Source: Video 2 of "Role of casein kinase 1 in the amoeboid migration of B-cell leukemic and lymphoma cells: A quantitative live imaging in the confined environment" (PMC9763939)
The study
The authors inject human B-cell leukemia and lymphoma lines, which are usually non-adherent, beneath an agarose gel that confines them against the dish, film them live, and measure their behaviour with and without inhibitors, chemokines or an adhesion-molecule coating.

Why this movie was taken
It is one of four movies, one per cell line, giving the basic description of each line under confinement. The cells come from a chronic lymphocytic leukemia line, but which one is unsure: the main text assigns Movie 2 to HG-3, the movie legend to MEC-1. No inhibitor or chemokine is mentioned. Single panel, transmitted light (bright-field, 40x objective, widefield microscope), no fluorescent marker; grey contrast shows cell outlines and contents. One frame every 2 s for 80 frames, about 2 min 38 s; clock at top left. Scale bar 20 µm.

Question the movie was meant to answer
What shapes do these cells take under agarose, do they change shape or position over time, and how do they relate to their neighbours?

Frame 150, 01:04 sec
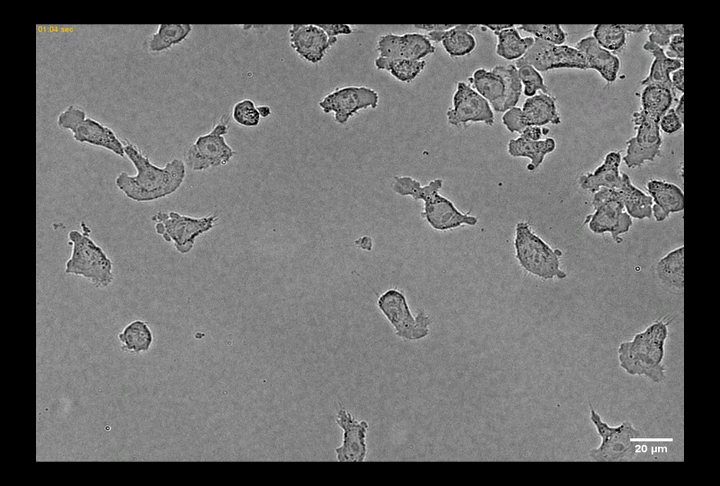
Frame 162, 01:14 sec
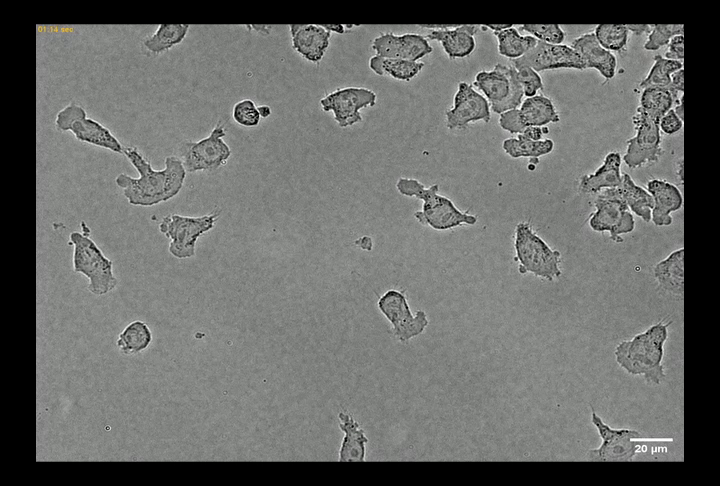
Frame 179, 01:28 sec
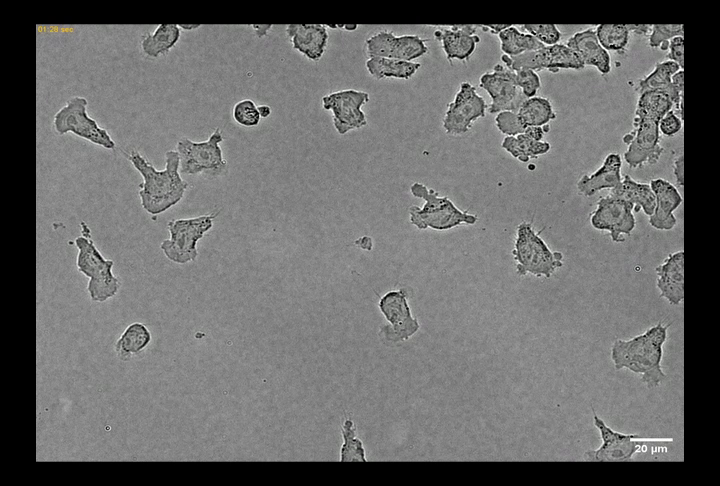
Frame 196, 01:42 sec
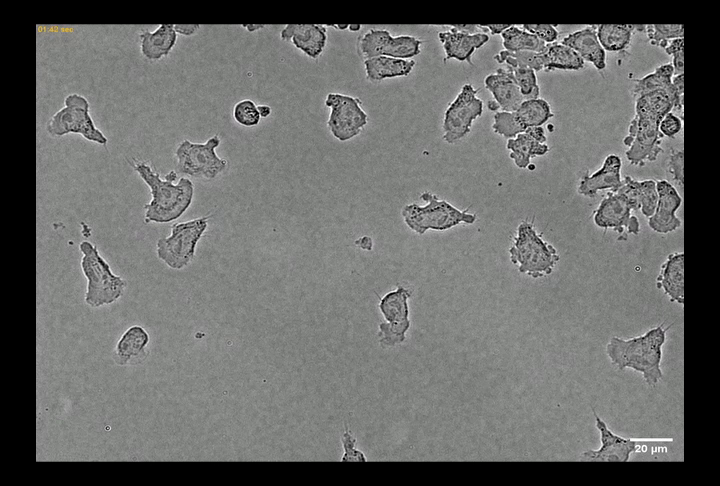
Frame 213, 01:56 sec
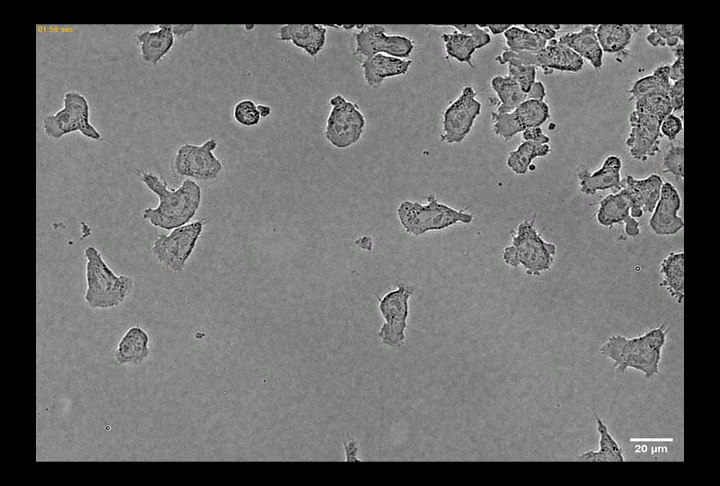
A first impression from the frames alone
Two large cells that do not touch go through the same sequence: smooth margin, blebs around the margin, then one lobe. The notes treat the spindle-shaped cell as a single case. The large cell at the right edge follows a similar order. It first has a fuzzy, smooth margin (to about frame 159). Its visible rim then becomes beaded (about 181-213), and one smooth lobe grows (about 241-263). The spindle-shaped cell starts knobs at about 143-149, blebs around its margin by 196, then spreads on one side. The overlap in time without contact suggests either an intrinsic programme of flattened cells (cortical contraction, bleb competition, one winning outlet) or a local trigger such as gel pressure, osmotic change or light dose. Confined cells are known to switch from blebbing to a stable front. The shared timing is the less expected part, and it rests on two cells, one only partly visible.

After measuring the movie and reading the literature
Leukemia cells bubble before growing a new front
Two flattened leukemia cells more than 40 micrometres apart each went from a smooth front through a ring of bubbles to one new lobe, about half a minute apart; related front changes in neighbouring cells make ordinary re-aiming the likeliest reading, but its cause was not tested.

What could not be tested comes first: there is no myosin, actin or tension marker, six cropped cells are too few to test whether bleb onsets cluster, and only Figure 1 of the source paper was opened. The cause is therefore open.

The sequence itself is there, in 2 of 2 flagged cells. The spindle-shaped cell has a smooth, finely spiked margin until 56 s, puts out a first knob at 58 s, carries beads on front and flanks by 90-108 s, then holds two rival lobes, of which the left wins by about 125 s. It shortens from 36.7 to 26.4 um. Its front hardly retreats before the first bleb; most of the 8 um retreat follows, so blebs are not simply what a withdrawn front leaves behind. The cell cut by the right edge has a thin fan that stops at 82-86 s, beads along the visible rim from 84-88 s and shows one lobe by 150 s. Half of it is unseen and automatic counting failed on it.

The shared timing is loose between these two: 28 s apart at onset and 20-25 s at the end, across 43-52 um. In the wider field the evidence cuts both ways. Among six isolated cells cropped, onsets of beading or roughening run from 40 to 126 s, yet four fall at 40-58 s, and a neighbour between the groups also replaces its front. A field-wide trigger is thus less likely than chance, in my judgement, but not excluded.

Related changes favour ordinary repolarisation. One cell turns one of several blebs into its new front, another does so from a single bleb, and one Video4 cell goes through the same order. Against a fixed programme, a Video1 cell changes front with no bleb ring, one cell here beads without a lobe at that site, and another shows only a rough margin and then a fan.

The nearest paper opened, on confined zebrafish progenitors, already describes blebs replacing lamellipodia and a bleb stabilising by chance; a review adds that agarose confinement raises blebbing. What is left is a transient case in a CLL line. Figure 1B shows the same spindle cell, labelled MEC-1, before it blebs, supporting the legend's name for this movie. Passages of the paper found by keyword do not describe the sequence. Longer recordings with markers, and onset times for every cell in the field, would decide.

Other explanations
1. Shared local or field-wide trigger (gel pressure, osmotic change, light): about 15%. For, and against my preferred reading: four of the six cropped cells begin beading or roughening at 40-58 s, and the uropod-bearing neighbour at (450,240) also withdraws and replaces its front during frames 150-213. Against: the other two begin at 84-88 s and about 126 s; the two flagged cells differ by 28 s; the large cell at (650,385) keeps few beads throughout. Light dose, focus and gel pressure were not measured; onset clustering was not tested.
2. Signal between the two flagged cells: about 3%. One pair, one lag; nothing tests it.
3. Retraction beads or ruffles read as blebs: about 10% overall. Unlikely in the spindle cell (round rimmed knobs beyond the old edge); possible for the lower rim of the right-edge cell.
4. Apoptotic blebbing: under 2%; both cells then form a smooth lobe.
5. Display or compression artefact: under 1%.

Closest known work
Nearest opened: PMC4328143 (passages; zebrafish progenitors). Same: confinement raises cortical myosin, blebs rise at the expense of lamellipodia, chance contractility fluctuations let a bleb stabilise as the front without outside cue. Differs: embryonic cells, lasting stable-bleb state, myosin imaged. Left as new: only that CLL-line cells already polarised under agarose show a transient bleb phase (about 60-70 s in the two flagged cells) before a new front.
PMC9337749 (passages; review): confinement and agarose raise blebbing; non-persistent blebbing cells can switch to stable blebs. No lymphoid front-change sequence in the passages read.
Not opened, abstracts only: PMC2808253 (T cells bleb without microtubules, drug-induced); PMC7028084 (T-cell blebbing after partial Arp2/3 loss); PMC7153896 (depolarise and repolarise on microlanes); PMC11068741 (THP-1 blebs in channels).
A search for MEC-1/CLL blebbing gave nothing matching.

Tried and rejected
Automatic bead count on the right-edge cell failed (0-3 where the eye sees about ten). Tight mask rejected for length and area because it misses the faint front. Drift check on a fixed speck was dominated by passing cells and discarded; the speck stays in place by eye. Withdrawn on checking: my earlier statements that neighbours keep their fronts (one does not), that retraction precedes blebbing (mostly it follows), and that timing shows independence (four of six onsets fall at 40-58 s). No onset-clustering statistic: six cells, chosen by eye, too few.

